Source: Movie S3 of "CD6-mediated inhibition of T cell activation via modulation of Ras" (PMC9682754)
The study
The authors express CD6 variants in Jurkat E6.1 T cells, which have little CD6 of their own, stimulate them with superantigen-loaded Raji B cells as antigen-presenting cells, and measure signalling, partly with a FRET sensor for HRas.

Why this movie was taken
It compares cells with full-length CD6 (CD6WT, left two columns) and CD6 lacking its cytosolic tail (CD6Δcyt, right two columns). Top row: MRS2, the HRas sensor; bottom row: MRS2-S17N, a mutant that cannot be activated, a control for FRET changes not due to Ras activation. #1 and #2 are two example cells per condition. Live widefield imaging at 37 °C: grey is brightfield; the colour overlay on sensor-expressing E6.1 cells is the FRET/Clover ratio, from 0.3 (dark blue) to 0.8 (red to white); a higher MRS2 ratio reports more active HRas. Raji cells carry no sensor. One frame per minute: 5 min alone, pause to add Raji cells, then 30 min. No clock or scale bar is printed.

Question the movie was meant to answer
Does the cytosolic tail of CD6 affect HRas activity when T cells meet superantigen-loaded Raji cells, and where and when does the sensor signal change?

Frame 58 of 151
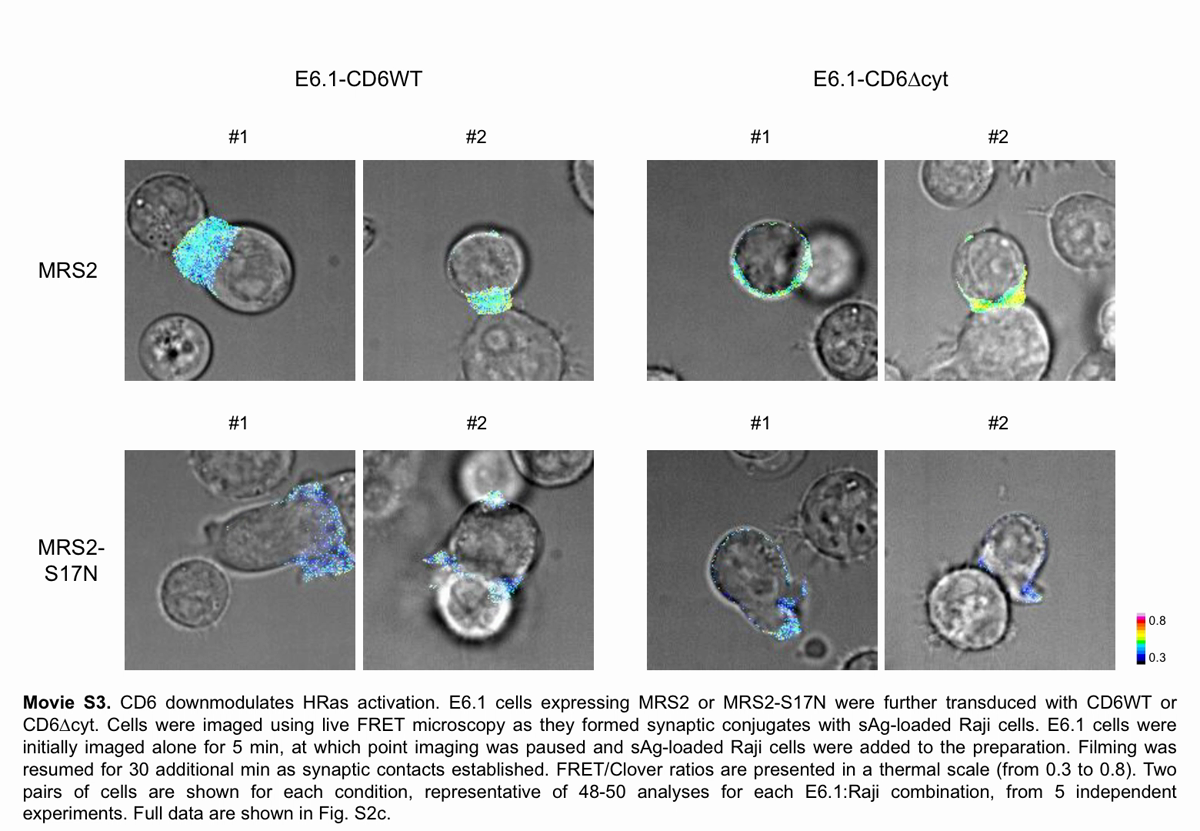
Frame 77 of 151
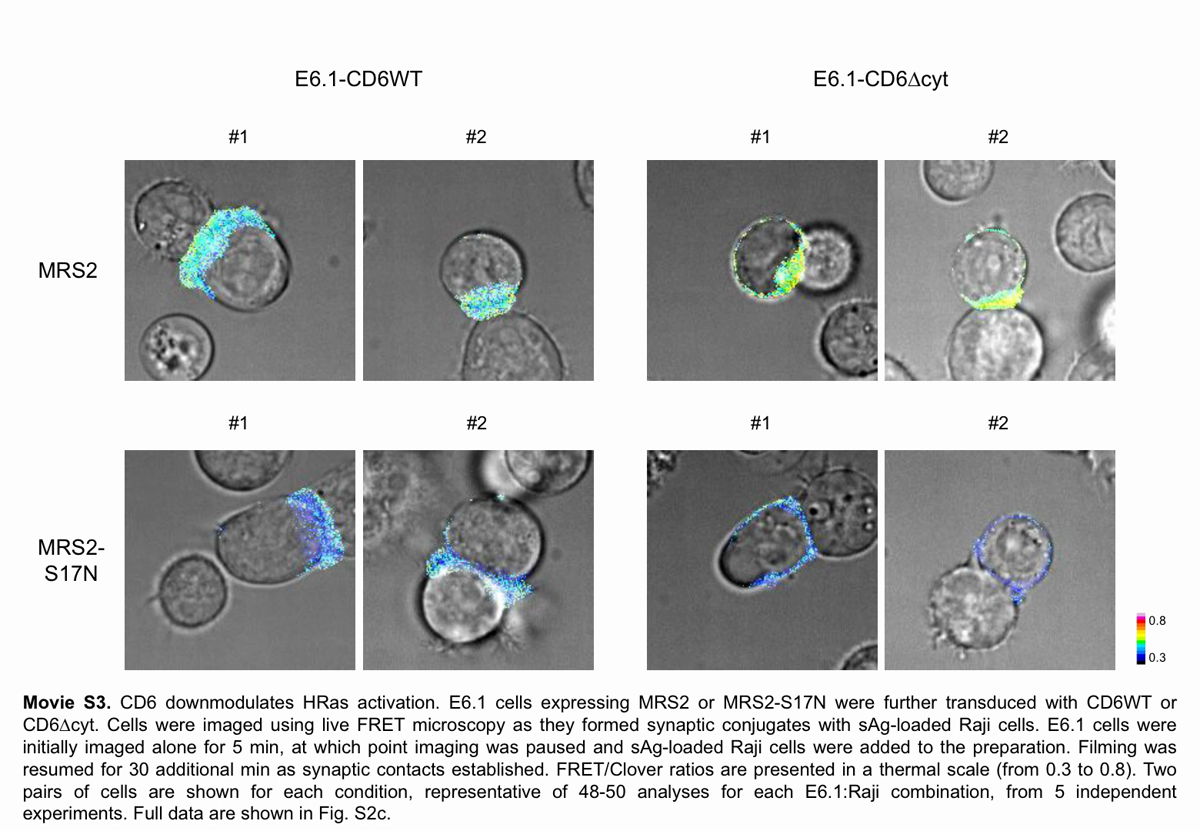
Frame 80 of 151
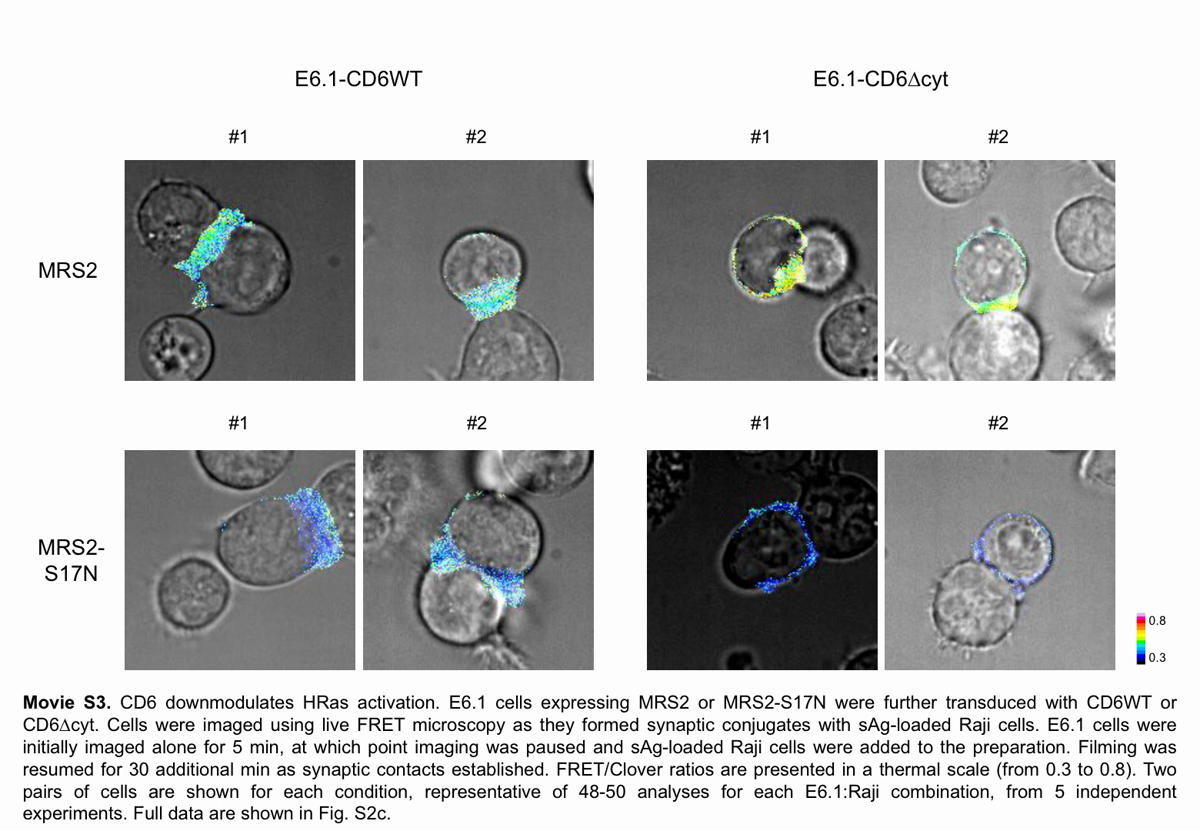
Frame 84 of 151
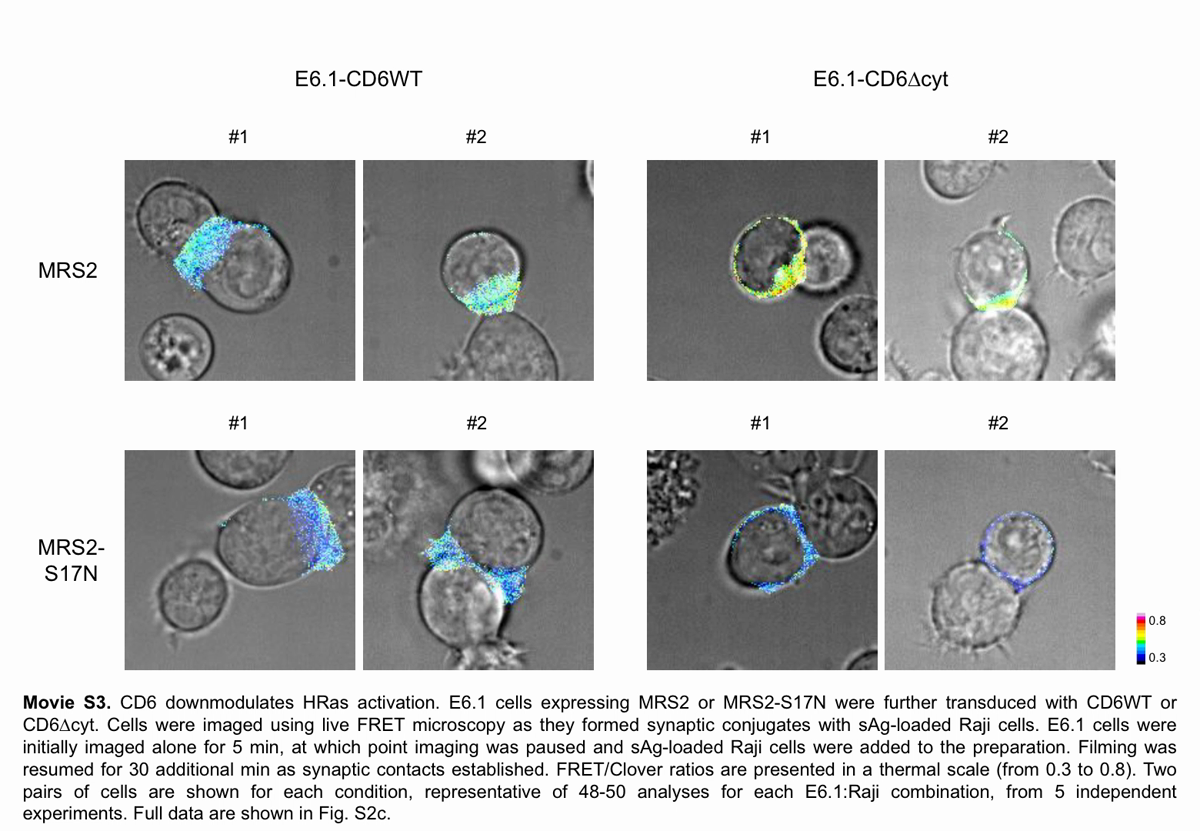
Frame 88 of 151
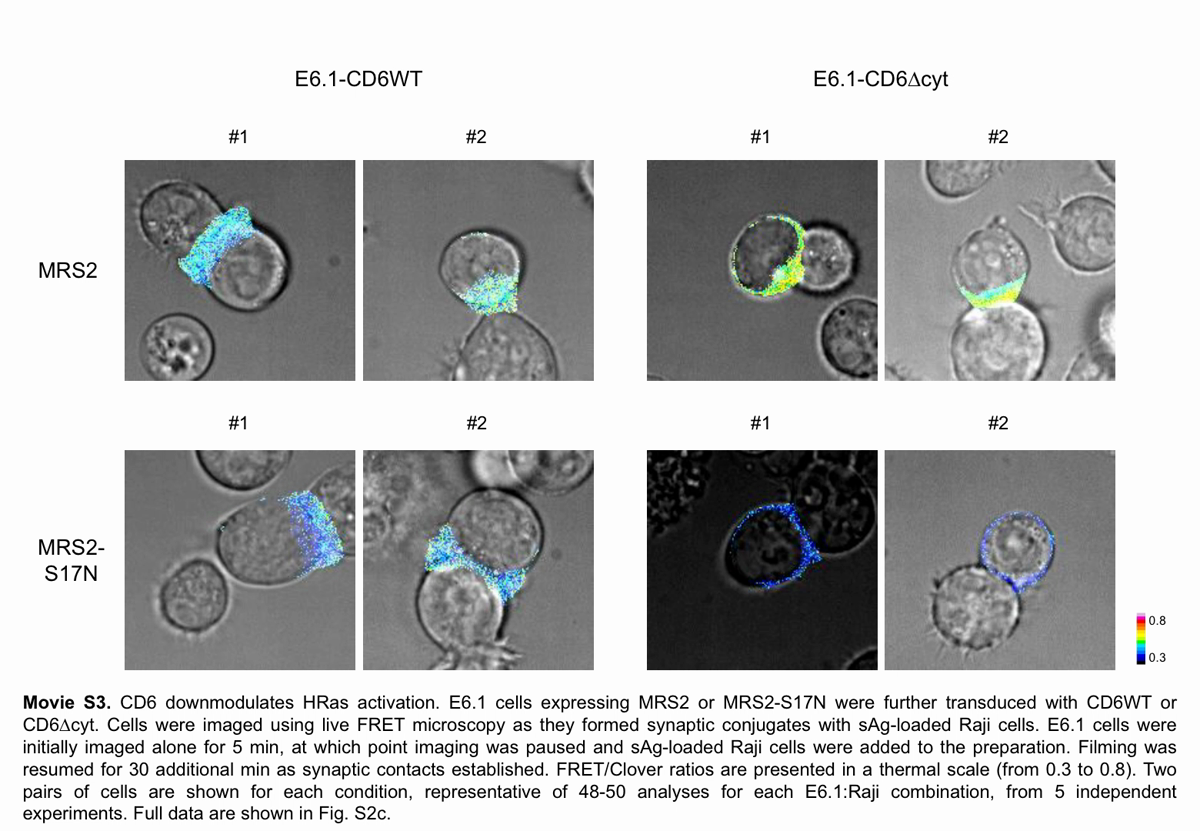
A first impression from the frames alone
CD6WT cells almost empty their free rim of displayed sensor after docking, while tailless CD6 cells keep a sensor-bearing rim. Seen: from about frame 69, both CD6WT MRS2 cells and both CD6WT S17N cells show sensor almost only at the contact. CD6Δcyt S17N #1 and #2 and CD6Δcyt MRS2 #1 keep sensor around much of the body, and CD6Δcyt MRS2 #2 does so intermittently. CD6WT MRS2 #2 and S17N #2 did show rim sensor before docking (frames 20-27), so the emptying goes with conjugation. The split also holds for S17N, so it does not follow the sensor's own activation. Inference: the CD6 tail may help gather HRas-bearing membrane at the synapse, perhaps through adaptors or actin, separately from limiting HRas activity. The earlier notes discussed rim ratio, not this difference in distribution. Caveats: an intensity mask, expression level, focal height and only four cells per CD6 form.

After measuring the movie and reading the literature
Ras sensor leaves far side of CD6 cells
After docking, all 4 filmed T cells with full-length CD6 show Ras sensor almost only on the side touching the partner cell, while 3 of 4 cells with tailless CD6 clearly keep some on the far side, but 1 of 4 cells with almost no CD6 also empties its far side, so the movies do not show that the CD6 tail is the cause.

The decisive tests cannot be run here: the movie gives a masked ratio of eight selected cells, not raw sensor intensity in an unbiased set.

When a Jurkat T cell meets a superantigen-loaded B cell, membrane and membrane-anchored proteins crowd towards the contact. The reader saw that cells with full-length CD6 leave the far side bare of displayed HRas sensor, while tailless-CD6 cells keep a coloured outline.

The pixels show this, within limits. Over six late timepoints, sensor marks 1-2% of the free half in 4 of 4 CD6WT cells, against 42, 15, 43 and 76% in the tailless cells. Five further late frames agree for 3 of 4 tailless cells; the fourth is intermittent and touches the highest WT cell when centres are jittered, and it overlaps WT when a wider sector is scored. WT cells showed sensor on about half of their outline before docking, so emptying follows contact. It occurs with S17N too, so sensor activation is not the cause. Three of four tailless cells also lost about half of their coverage, and tailless cells tended to start fuller (poorest half 0.50 v 0.25, p 0.07). The difference is therefore one of degree.

Movie S2 tests the cause from another side, as parental cells have almost no CD6. Docked coverage is 76, 6, 12 and 47%. As a group they are nearer tailless than WT cells (p 0.027, post hoc), which favours a tail effect. Yet 1 of 4 goes from 87% of the whole outline before docking to 6% of the free half, so emptying does not need added CD6, and at a stricter threshold 2 of 4 equal WT.

Seen: the displayed difference. Untested: real depletion of the rim, any role of the tail, and adaptors or actin. No mask description was found, and a rim just below it would vanish. WT cells here are larger on average with thicker cuffs. CD6 levels of the two forms look similar (Fig. 1a); sensor levels per cell are unknown.

The paper reports synaptic accumulation of both probes and plots ratios only; Fig. 4a shows the contrast in the same #1 cells without comment. Nearest known is PMC11127300, in the same cell system: CD6 itself needs its tail to reach the synapse. PMC6376265 links phosphorylated tail peptides to ERM proteins. What would be new is only tail-dependence of HRas-anchored membrane.

General crowding seen through a mask in few cells is most likely (about 65%); a tail effect about 15%. Raw contact-to-rim intensity in the existing 48-50 conjugates per condition, against each cell's own pre-docking value, would decide.

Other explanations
1. The CD6 tail promotes gathering of HRas-anchored membrane at the synapse (about 15%). For: 4 of 4 WT empty, 3 of 4 Dcyt clearly do not, in both sensors; parental cells as a group are nearer Dcyt (Mann-Whitney p 0.027 v WT, post hoc, threshold 40); the tail carries CD6 itself to the synapse (PMC11127300) and phosphorylated tail peptides bind ERM proteins (PMC6376265). Against: 1 of 4 parental cells empties fully without added CD6; at threshold 70, 2 of 4 parental cells (0.02, 0.00) equal WT; the split overlaps with the wider sector. Cause untested.
2. Chance selection of cells (about 15%, overlapping the best explanation). For: 2 examples per condition of 48-50; parental range 0.06-0.76. Against: consistency of 4 of 4 WT.
3. Sensor activation traps the probe (under 3%): S17N shows the same, 2 of 2 WT empty and 2 of 2 Dcyt keep.
4. Different CD6 level: Fig. 1a histograms of the two forms largely overlap, so a gross difference is unlikely; sensor level per cell is untested.
5. Compression or brightfield rescaling as the whole cause (under 5%): split survives brightfield changes; chroma loss lowers absolute coverage of thin lines.

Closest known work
PMC11127300 (opened), nearest: same E6.1/Raji/superantigen system; CD6WT goes to the synapse, CD6Dcyt mostly does not. Same tail and direction, but about CD6 itself. Left as new: only the possible tail-dependence of HRas-sensor (inner membrane) distribution, which is unproved.
PMC6376265 (opened): phosphorylated CD6/CD5 tail peptides bind ERM FERM domains; no sensor or membrane distribution.
PMC9682754 (source, opened): synaptic accumulation of both probes; no distribution comparison between CD6 forms.
PMC6189472 and PMC2065899 (openings only; not opened): CD6-TCR interplay at the synapse; H-Ras transfer between cells.

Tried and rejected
Threshold 20-70 with the 90-deg limit kept the split; the 60-deg limit in late frames did not. Centre and direction jitter: 3 of 4 Dcyt robust, 1 marginal. Empty-area test 0. Strict need for CD6 rejected by 1 of 4 parental cells, with its full pre-docking outline measured. Sensor activation rejected by S17N. Cell radius v coverage: rho -0.62, p 0.10, n 8, inconclusive. First hand ellipses were off-centre and corrected. Raw intensity cannot be recovered. Searches found no report of CD6-dependent HRas or lipid-anchor distribution.

